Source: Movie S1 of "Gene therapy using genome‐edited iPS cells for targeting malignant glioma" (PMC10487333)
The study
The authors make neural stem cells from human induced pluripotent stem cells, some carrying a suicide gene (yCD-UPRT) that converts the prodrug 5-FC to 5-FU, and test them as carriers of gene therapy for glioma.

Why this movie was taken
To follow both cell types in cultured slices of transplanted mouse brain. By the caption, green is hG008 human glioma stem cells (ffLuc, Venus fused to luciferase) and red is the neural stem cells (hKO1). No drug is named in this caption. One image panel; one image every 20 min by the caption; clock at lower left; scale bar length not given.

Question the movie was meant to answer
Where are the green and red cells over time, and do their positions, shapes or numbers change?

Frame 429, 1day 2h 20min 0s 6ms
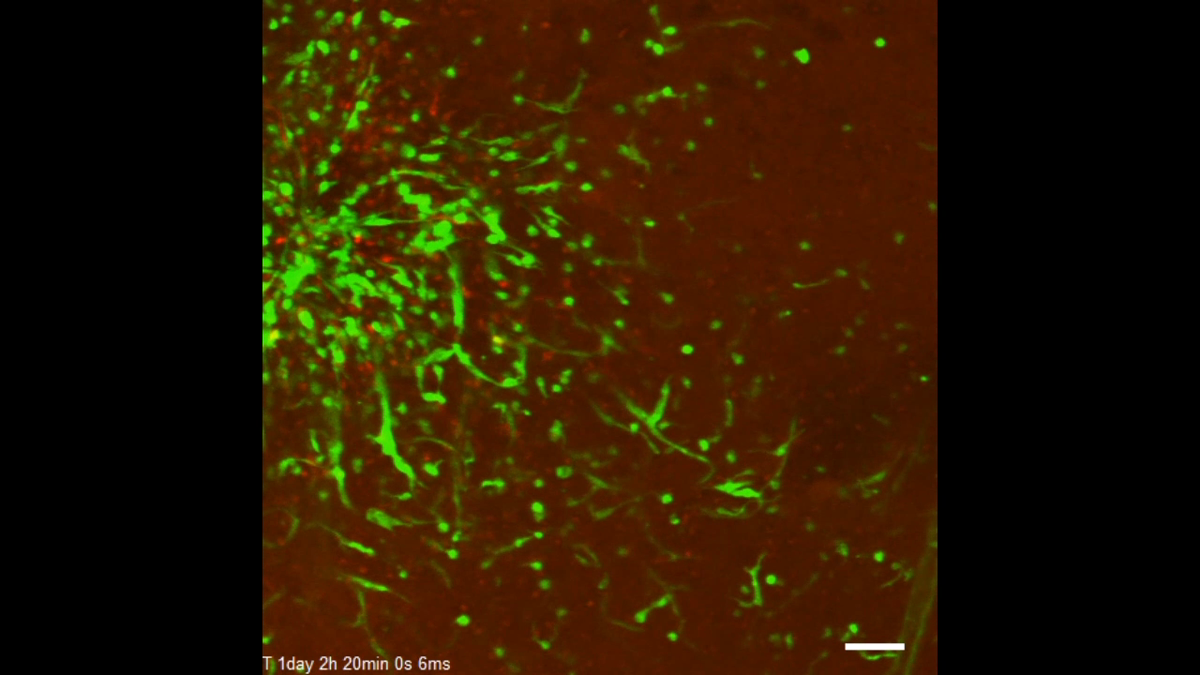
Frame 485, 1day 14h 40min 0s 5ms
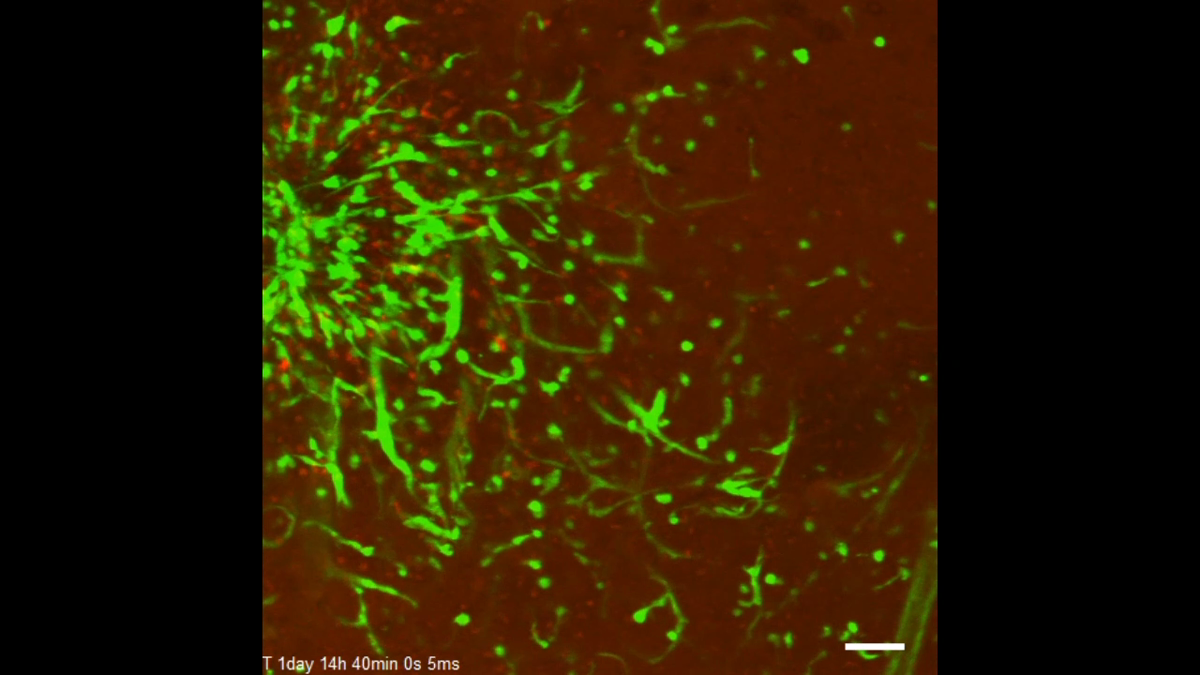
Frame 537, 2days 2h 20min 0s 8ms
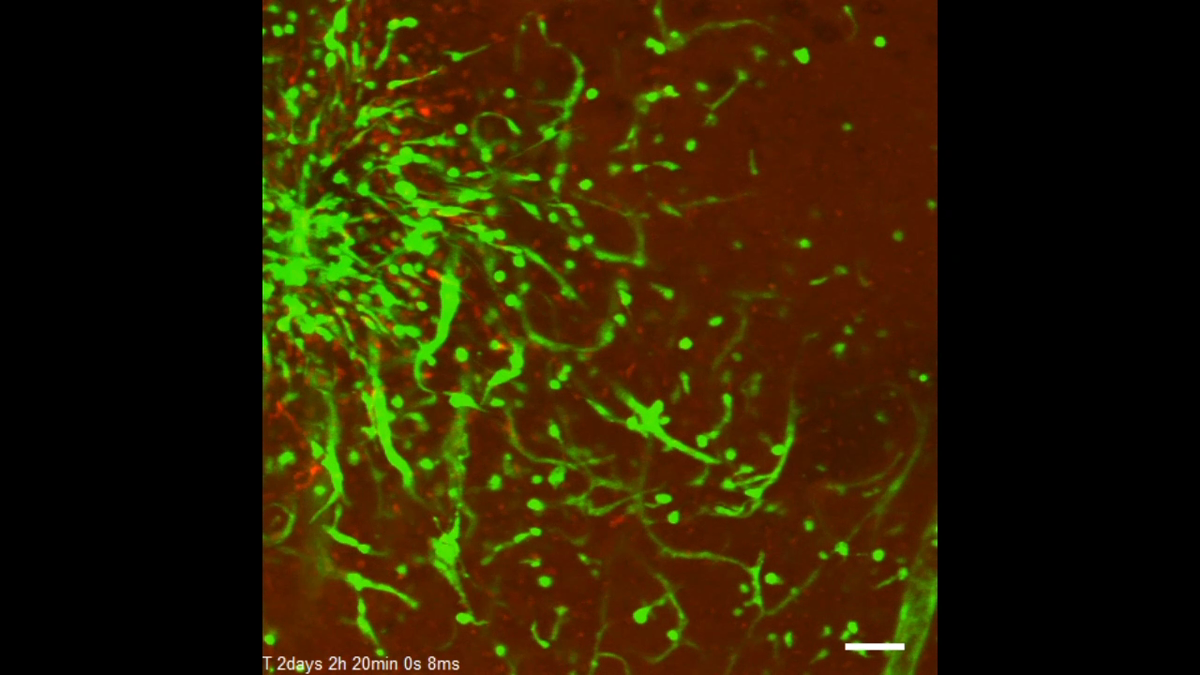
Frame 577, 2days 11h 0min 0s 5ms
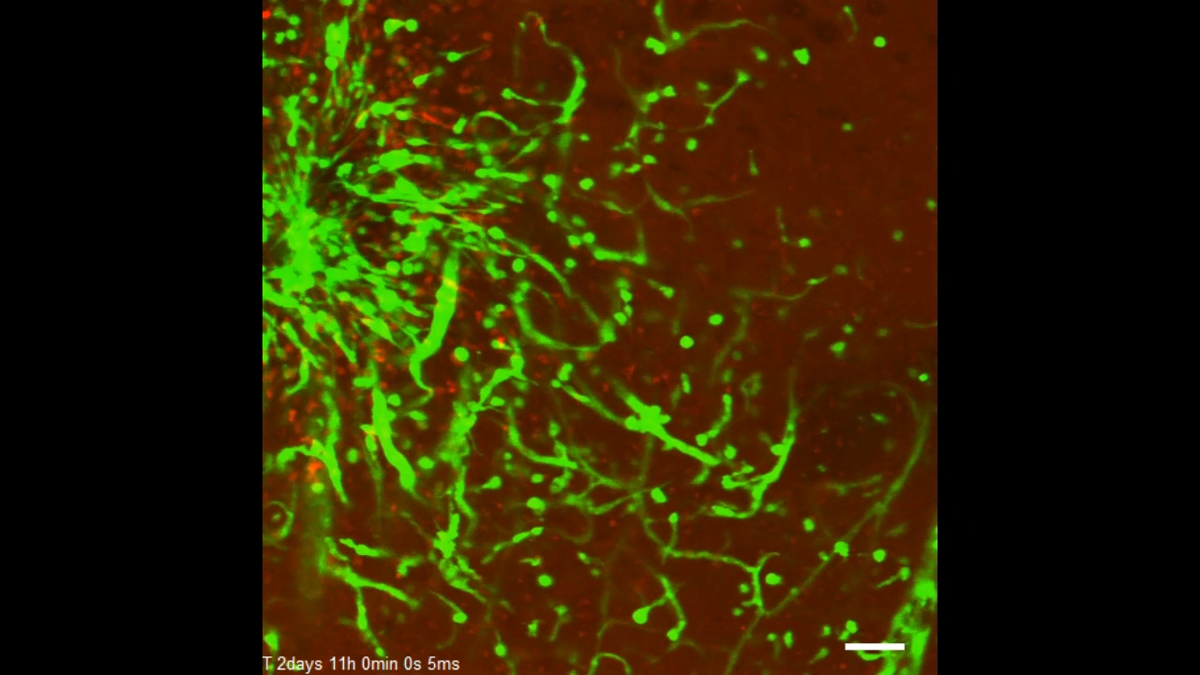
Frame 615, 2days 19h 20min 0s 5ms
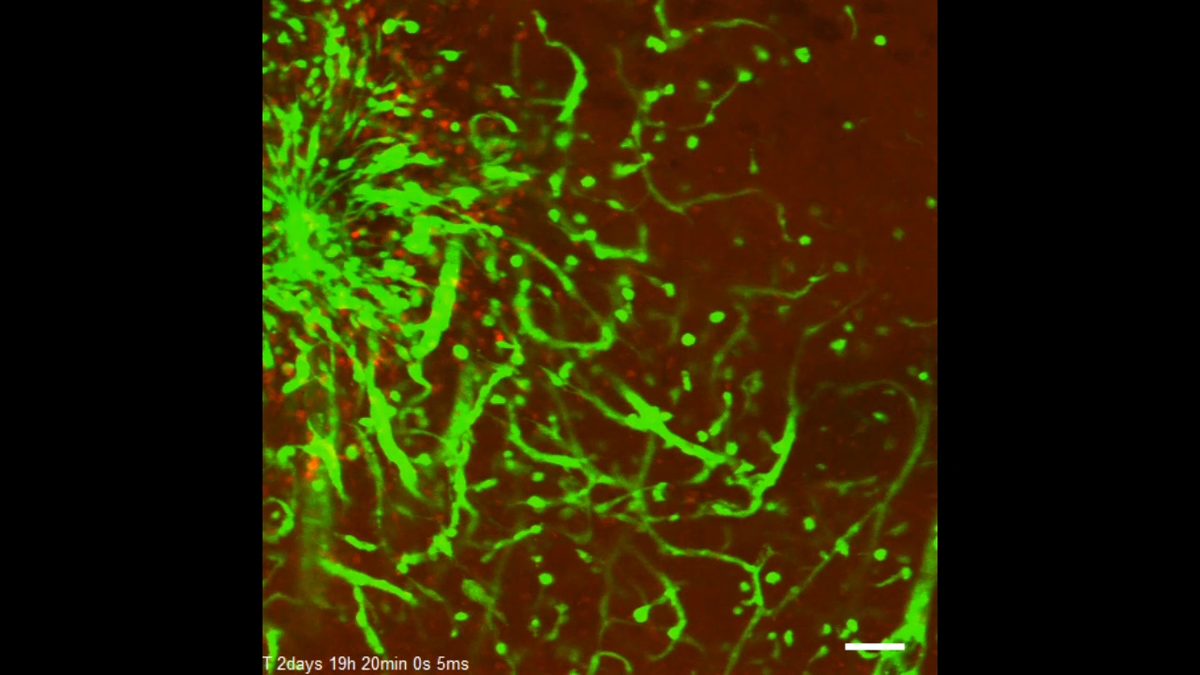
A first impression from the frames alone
A track-bound glioma arm rounds up at one end and leaves a sphere that stays put for about 30 h. Seen: the arm is elongated at about 1 day 10 h, has a ball at its inner end by 1 day 13 h, and separates from the junction. The ball then keeps nearly the same place, size and brightness to 2 days 19 h while nearby strands reorganise. Inference: this may show how the many immobile rounded Venus-positive bodies farther out arise, by a migrating cell switching to a rounded state. Mitotic rounding should end sooner, and steady brightness argues weakly against lysis. An hKO1-positive body rests within about one scale bar, so a neighbour effect is possible but unproven.

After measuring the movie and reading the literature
The sphere was there before the arm
A round green body that seemed to form when a track-bound arm balled up was already at the same spot for the whole second clip and much of the first; green material lay along the track beside it for a while and then withdrew away from it.

First, what could not be tested. There are no z-stacks, no human-nuclear, death or vessel markers, and no independent replicate, so the identity of the body while it overlaps its neighbour, its nature, and any cause remain open. The claim here concerns one body.

The first reader saw a glioma arm along a forked track, a ball at its inner end, then a free sphere lasting about 30 h, and proposed that a migrating cell had rounded up. The later half is real. Between frames 481 and 485 the bulb loses its neck and stays isolated for about 29 h. It grows by about a third, and its steady brightness is largely display clipping.

The beginning is wrong. Measured from a tiny fixed dot, and with a tracker free to wander, the body holds its place in 154 of 154 frames of the second clip. It is a discrete round object at sampled frames 309-325 and 345-377. In the first clip it lies beside the same dot in 13 of 13 sampled frames from frame 187. It precedes the separation by at least two and a half days of recording.

A neighbouring strand reaches the body at about frame 385 and a thin process extends past it along the track, reaching an outer cell at about 413. While strand and body overlap (frames 385-457, about 16 h), the body keeps its own intensity maximum in 37 of 37 frames. Material in the arm then moves outward in two pulses, away from the ball. That is the opposite of an arm collapsing into a sphere.

Three measurements go the other way. The body is larger after the overlap (138 against 65 px at half maximum), although the field also brightens. The inner arm refills between pulses, so some material may come from the body or junction. And of 38 rounded bodies at frame 493 only 22 are shown to have been round at frame 309. Of three that looked elongated earlier, two changed shape again, and one (number 15) became compact, perhaps through division. So rounding elsewhere is not excluded; it is simply not what this cell did.

Mitosis looks different: one cell in the same crop rounds, becomes two-lobed and re-spreads within frames 555-563. The hKO1 neighbour arrives about 80 frames before separation, with no event tied to it.

The untreated half of Movie S3 is the same slice. The paper's text does not discuss this; its slice figures S2C and S7B could not be displayed. Resident glioma somata with transient processes are known in live brain (PMC7881116), and round-state transitions in slices are modelled in PMC13728213. The corrected observation is ordinary.

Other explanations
1. An elongated migrating cell rounds up and stays round: about 5%. For: the isolation at 481-485, the larger area afterwards. Against: body already round and in place at the start of clip 2 and present in clip 1; arm material moves outward.
2. Swap or joining in projection, with a strand cell taking or sharing the body's place during 385-457: about 12%. For: merger, area rise. Against: own maximum at the same offset in 37/37 frames. Needs z-stacks, which do not exist here.
3. Mitotic rounding: about 1%. One nearby cell (n = 1) is round at about 555-557, two-lobed at 559 and re-spread by 563, 1-2 h; the target is round for 29 h with no division seen.
4. Death, debris or a phagocyte holding Venus, as the nature of the resident body: not excluded, roughly 15-20%, and compatible with the best explanation. The short process at 333-341 argues weakly for a living cell.
5. Effect of the hKO1 neighbour: no support, not tested statistically. A red body is near from about frame 401, some 80 frames before separation. Red signal on the sphere itself also rises from about 73 to 90 after frame 533, after the separation, unexplained.

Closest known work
PMC7881116 (opened, passages), nearest: in live mouse brain, perivascular glioma somata remain 'at the very same spot over weeks' while extending and retracting tumour microtubes. Same: fixed soma, transient process nearby. Differs: vessels stained, intravital, cells elongated rather than round. Nothing of substance is left as new in our case.
PMC6503361 (opened, passages): same group, hG008 line, slices every 20 min; pseudopods, to-and-fro movement, pause and squeezing before division. Long-lived round cells not described in the passages read.
PMC13728213 (opened, passages): slice imaging with a 'round' class and modelled transitions, including perivascular translocation to round, raised near microglia; covers the first reader's hypothesis as a class.
PMC6818150, PMC11387418: search abstracts only, not opened.

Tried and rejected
First centroid tracker hopped from the dot to the sphere; a fixed-offset search partly imposes its own answer, so it was replaced by an unconstrained hill-climb. One script ran out of memory.
Census of 38 rounded bodies at frame 493: 37 traced back to 309 (43 of 300 random points also survive), 32 consistent forward and back, 22 already round at 309. So 16 of 38 are not shown to have been round at the start, and the census does not exclude elongated-to-round switching elsewhere. I looked at three that appeared elongated earlier in the montage (numbers 14, 15, 29): 14 and 29 change shape again or re-elongate; 15 is elongated to 483, round at 493, then compact with a new neighbouring body by 573, possibly a division. Number 15 is the only one that leaves the idea open (1 of 38), and it is not the reported cell.
Constant brightness rejected because of clipping.

